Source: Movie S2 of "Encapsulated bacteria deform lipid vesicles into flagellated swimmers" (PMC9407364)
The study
The authors enclose motile Escherichia coli (strain AD83, a smooth-swimming cheY deletion derived from AB1157, carrying an eGFP plasmid) inside giant lipid vesicles made of POPC. They soften the vesicles by letting water evaporate from the outer solution, and study how the bacteria and the membrane affect each other.

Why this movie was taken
It is a high-magnification, high-speed view of one membrane tube with bacteria inside it. The greyscale signal appears to be fluorescence from DiIC18, a dye in the vesicle membrane, as in the matching still figure; the movie legend does not name the channel. The bright disk on the left is the vesicle, out of focus; the tube lies to its right and appears to hold two cells. Depth of focus is small, so parts of the tube can blur. Single panel, no printed clock. High-magnification movies were recorded at 400 frames per second; playback is slowed 40x. Scale bar 10 µm.

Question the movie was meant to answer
What shape does the membrane take around and between the enclosed bacteria, and does it change over fractions of a second?

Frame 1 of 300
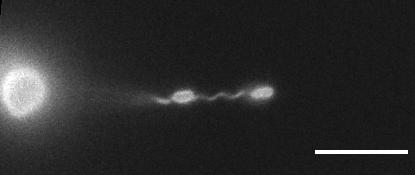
Motile *E. coli* are pushing on a lipid membrane from inside, and two of them appear to have been carried out into a tube drawn from their vesicle. Each cell normally swims by turning several helical flagella, which gather into a bundle behind the body while the body counter-rotates. Without CheY the motors keep turning counterclockwise, so the bundle stays together and the cell pushes steadily without tumbling. A taut vesicle would resist that push, but evaporation draws water out osmotically, leaving spare membrane and lower tension, so a swimmer can extrude a tube.

The tube is already formed here. Membrane dye outlines two swellings, each about 2.5–3 µm long, as expected for membrane fitted closely around a cell body, with one cell at the tip and the other about 8 µm behind it. Between them the membrane narrows to a thin thread that is wavy rather than straight, repeating roughly every 2–2.5 µm, close to the known pitch of a normal *E. coli* flagellar helix. The membrane therefore probably wraps the tip cell's bundle, and the short wave behind the second cell suggests the same there. Static buckling of a slack tube could also look wavy. One frame cannot show rotation; the test is whether the waves travel or turn within milliseconds.

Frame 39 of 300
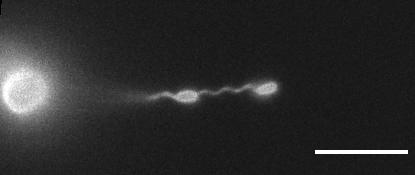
The membrane thread is being actively reshaped by a helix turning inside it, most likely the tip cell's flagellar bundle. Crests leave the tip cell and run rearward toward the second cell, one every 12 ms or so (assuming 2.5 ms per frame), while their spacing stays near 2.3 µm. That means about 85 turns per second and a wave speed near 200 µm/s. A static buckle would not travel, and thermal undulations would not keep one wavelength and direction. The rate lies just below the roughly 100 Hz quoted for *E. coli* flagella (PMC7326100), and rearward waves are what forward thrust needs.

The tip body tilts up and down by about 15° once per wave, about eight times here, so the bundle probably sways it off-axis; this is too fast for typical body counter-rotation. Short crests also run rearward behind the second cell, near 75 Hz, which suggests it has a wrapped bundle too. That body also swings slowly from nose-up to nose-down and part way back, which may be its counter-rotation.

Both cells creep outward by about 0.3 µm, the vesicle by about half that, and the tip cell swings about 0.4 µm sideways. A helical membrane sleeve pushing on the outer fluid would do this, though the small advance does not prove it.

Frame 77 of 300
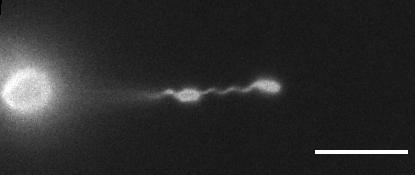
The thread behaves like a turning three-dimensional helix, which strengthens the case for a flagellar bundle wrapped in membrane. About once per turn, near 83 times a second, the membrane between the cells changes from a continuous wave to separate dashes sloping the same way and back. Shallow focus explains the dashes, because strands on one side of the helix are sharper than those on the other. A helix turning on a fixed axis would only slide that pattern along, so the axis probably also wobbles in depth, as the tilting tip body does.

The two cells wobble out of step. The tip cell still tilts once per turn of its bundle, about eight times in 95 ms. The rear body tilts quickly near 76 Hz, in time with the thread behind it, on top of one slow swing to nose-up and back. Two rates point to two separate bundles, and the slow swing is a better candidate for counter-rotation than either fast one.

Outward progress is only about 0.2–0.3 µm for each cell and about 0.3 µm for the defocused vesicle, so this interval does not show the tube lengthening.

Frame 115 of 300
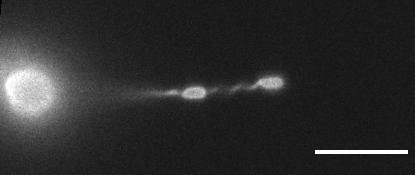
The wrapped bundle keeps turning near 83 Hz, and the rear cell now gains slightly on the tip cell. The rear body moves outward by about 0.6 µm, mostly in the second half of the interval, while the tip cell advances about 0.4 µm and the vesicle 0.3 µm. The cells' spacing therefore shortens by about 0.2 µm, from 8.6 to 8.4 µm, which suggests that the rear cell can shift along the tube rather than being locked to its neighbour. A change in tilt out of the focal plane could account for part of this.

Within each 12 ms turn the thread passes from a continuous wave to dashes that all slope up toward the tip cell, as expected if one side of a helix of constant handedness is in focus. Its rear-cell end fades more often than before, so the helix axis probably wobbles in depth there.

The tip cell tilts about eight times, once per turn. The thread behind the rear cell also switches from high to low with each turn of its own, slower bundle, while the rear body swings slowly nose-up by only a few degrees and back.

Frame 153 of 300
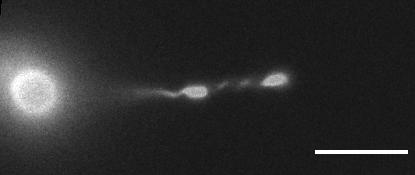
The vesicle now travels with its tube: its outline shifts outward by about 0.4 µm without growing longer, so it is translating rather than bulging. This is what two propelled cells towing it would produce. A bundle beating wholly inside the vesicle would exert little net force on the outer fluid, whereas a helical membrane sleeve whose waves run rearward can push against it. Drift remains possible from this field alone.

The tip cell advances about 0.6 µm but the rear cell only 0.2–0.3 µm, restoring the lost spacing and adding a little. My earlier suggestion that the rear cell shifts along the tube is therefore weakened; wobble could explain both changes.

The membrane neck behind the tip cell sharpens as the body tips nose-down and blurs as it tips nose-up, once every 12 ms or so. The bundle probably leaves the body off-axis, so each turn carries the neck through the focal plane and sways the body with it. Behind the rear cell, the thread jumps from high to low over single frames and a short crest runs rearward each time, near 74 Hz, which supports a second wrapped bundle.

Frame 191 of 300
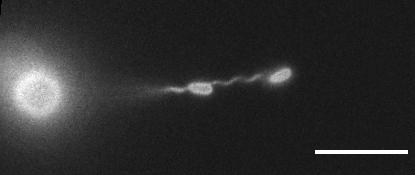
The two wrapped cells swing the tube sideways while pulling outward, which separates them from simple drift. In 95 ms both cells move about 0.5 µm sideways while the vesicle moves sideways by only about 0.1 µm, and the opposite way; a uniform flow would carry all three alike. Outward, the rear cell and vesicle gain about 0.4–0.5 µm and the tip cell 0.3 µm, so the spacing shortens by about 0.2 µm, within its usual wobble. The outward rate, 4–5 µm/s, is far below the 27 µm/s measured for smooth-swimming *E. coli* cells in a swarm (PMC7326100), as expected for cells hauling a large load through a membrane sleeve. In another movie of this study, vesicles led by tubed bacteria travel along curved paths while nearby vesicles stay almost still, which makes towing likely here too.

The tip cell and the crests behind it keep cycling together, near 82 Hz. The rear body and its thread cycle more slowly, near 70 Hz, and rearward-moving crests are clear there, so each cell probably drives its own bundle. A slow nose-up swing of the rear body, over within roughly 75 ms, rides on this.

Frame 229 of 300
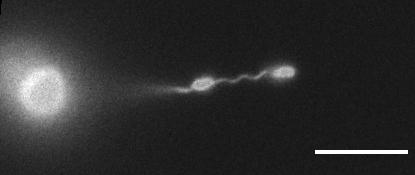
The two cells keep driving their bundles at different rates without visibly winding up the tube that joins them. That is plausible because POPC at room temperature is a fluid bilayer, which can flow around a turning helix rather than store twist. Crests behind the tip cell run rearward near 83 Hz, and the tip body tilts about eight times in step with them. The rear body and the thread behind it cycle near 70 Hz, with crests about 2.5 µm apart also running rearward. Over the second half of the interval the rear body swings slowly from level to its steepest nose-up tilt so far. The connecting thread keeps its 2.3 µm wave.

The vesicle moves outward by 0.5–0.6 µm, but the tip cell by only about 0.3 µm and the rear cell by 0.2 µm, while both cells swing a further 0.4 µm sideways. The vesicle therefore gains on the cells. Towing still fits the sustained travel, but strict movement as one unit does not; membrane tension may be drawing the vesicle in as the tube pivots.

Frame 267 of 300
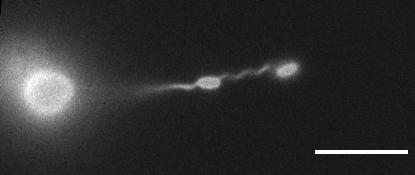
The rear cell catches up while its wrapped bundle comes into clearer view. It barely moves for about 30 ms, then advances steadily by roughly 0.5 µm as its body swings slowly from nose-up to nearly level and back to nose-up. More of the thread behind it comes into focus, and bends about one helical pitch apart run rearward along it frame by frame, supporting a second wrapped bundle.

The tip cell moves about 0.5 µm, mostly early, then stalls, so the spacing first grows and then shortens by about 0.2 µm. Since such changes have reversed before, wobble in depth probably explains much of it. The vesicle follows by about 0.5 µm, consistent with towing.

The vesicle also develops a blunt bulge, about 0.3 µm high, which travels around its rim toward the side facing the tube at roughly 25 µm/s. That is a swimming speed for *E. coli*, so another bacterium pushing along the inner wall is a good guess, though no cell is seen there; a shape fluctuation of slack membrane is the alternative.

Between the cells, dashes keep sloping up toward the tip, so the helix's handedness holds, and the tip body still tilts about once every 12 ms.

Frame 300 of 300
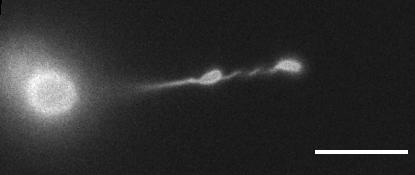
The enclosed bacteria are still reshaping their membrane as the movie ends, without slowing much. The tip body tilts seven times in 82 ms, its neck sharpening with each nose-down tilt, and crests 2.3 µm apart still run rearward near 81 Hz, as propulsion requires.

The connecting thread bobs against the rear cell by up to 0.4 µm with each turn, and its average meeting point slides from that body's upper side toward its middle as the body swings slowly nose-up. This fits a bundle that starts behind the tip cell and presses against its neighbour, whose slow swing moves the contact. Behind the rear cell, crests run rearward near 70 Hz for most of the interval; only in the last 10 ms does that thread look nearly straight.

The rim bulge on the vesicle passes across the tube-facing side and just beyond it, off the line of the tube, then fades. A push from a bacterium inside would do this better than a steady pull from the tube. The vesicle and rear cell advance another 0.3–0.4 µm and the tip cell 0.2 µm, again consistent with towing.

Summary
Smooth-swimming *E. coli* are enclosed in a membrane tube joined to their vesicle. Each cell probably drives a flagellar bundle that the membrane wraps. The slack, fluid membrane fits both bodies and narrows to a thread between them. The tube exists from 0 s, so its formation was not seen. Over about 0.75 s (300 frames, assuming 2.5 ms each) the connecting thread keeps a 2.3 µm wave whose crests run rearward, from the tip cell toward the rear cell, about 82 times a second (nearly 200 µm/s). The tip body tilts in step with them. The thread behind the rear cell carries its own rearward crests at about 70–76 Hz, and the rear body tilts with these and also swings slowly at 8–12 Hz. Both cells and the vesicle each travel about 3 µm outward (4 µm/s) with little net change in spacing. Rearward waves, forward travel and the cells' sideways swing make towing through helical membrane sleeves likely. In another movie of this study, vesicles led by tubed bacteria move while neighbours stay almost still.

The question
The movie answers this clearly for the membrane between the cells and well for the stretch behind the rear cell. The membrane closely follows each cell body. Between the cells it forms a helix-like thread, continuous in frames 1, 77 and 229 and broken into same-sloping dashes in frames 153 and 300. It passes between these states about once per 12 ms turn, so the shape changes within hundredths of a second. The pitch matches the 2.3 µm of a normal *E. coli* filament (PMC8291660) and the rate is close to the roughly 100 Hz quoted for flagella (PMC7326100). Flagella are not labelled, so the bundle is inferred from pitch, rate and direction. Behind the rear cell the thread is wavy whenever it is well focused, apart from brief straight moments such as frame 300.

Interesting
1. The tube pivots about its vesicle. The tip cell moves about 3 µm sideways and the rear cell about 2 µm, while the vesicle barely moves sideways. Uniform drift cannot explain this. The cells may be steering a curved path, as *E. coli* does near surfaces (PMC4438609) and as towed vesicles do in another movie of this study. The pivot is clear, its cause uncertain. Tracer beads and motor-inhibited cells would test it.

2. The two bundles turn at different rates, near 82 and 70–76 Hz, without visible winding of the tube. Bilayer flow may prevent twist from accumulating. The rear body's slow swing could be its counter-rotation, but it is also close to the difference between the two rates, as if the front bundle beats against it. Labelled flagella and a mark on the body would decide; gel-phase membrane would test the flow.

3. A bulge about 0.3 µm high travels round the vesicle's tube-facing rim from about 0.6 s, at roughly 25 µm/s. A third bacterium swimming along the inner wall would do this, but none is seen and a membrane fluctuation is possible. Imaging the cells' GFP alongside the membrane would decide.

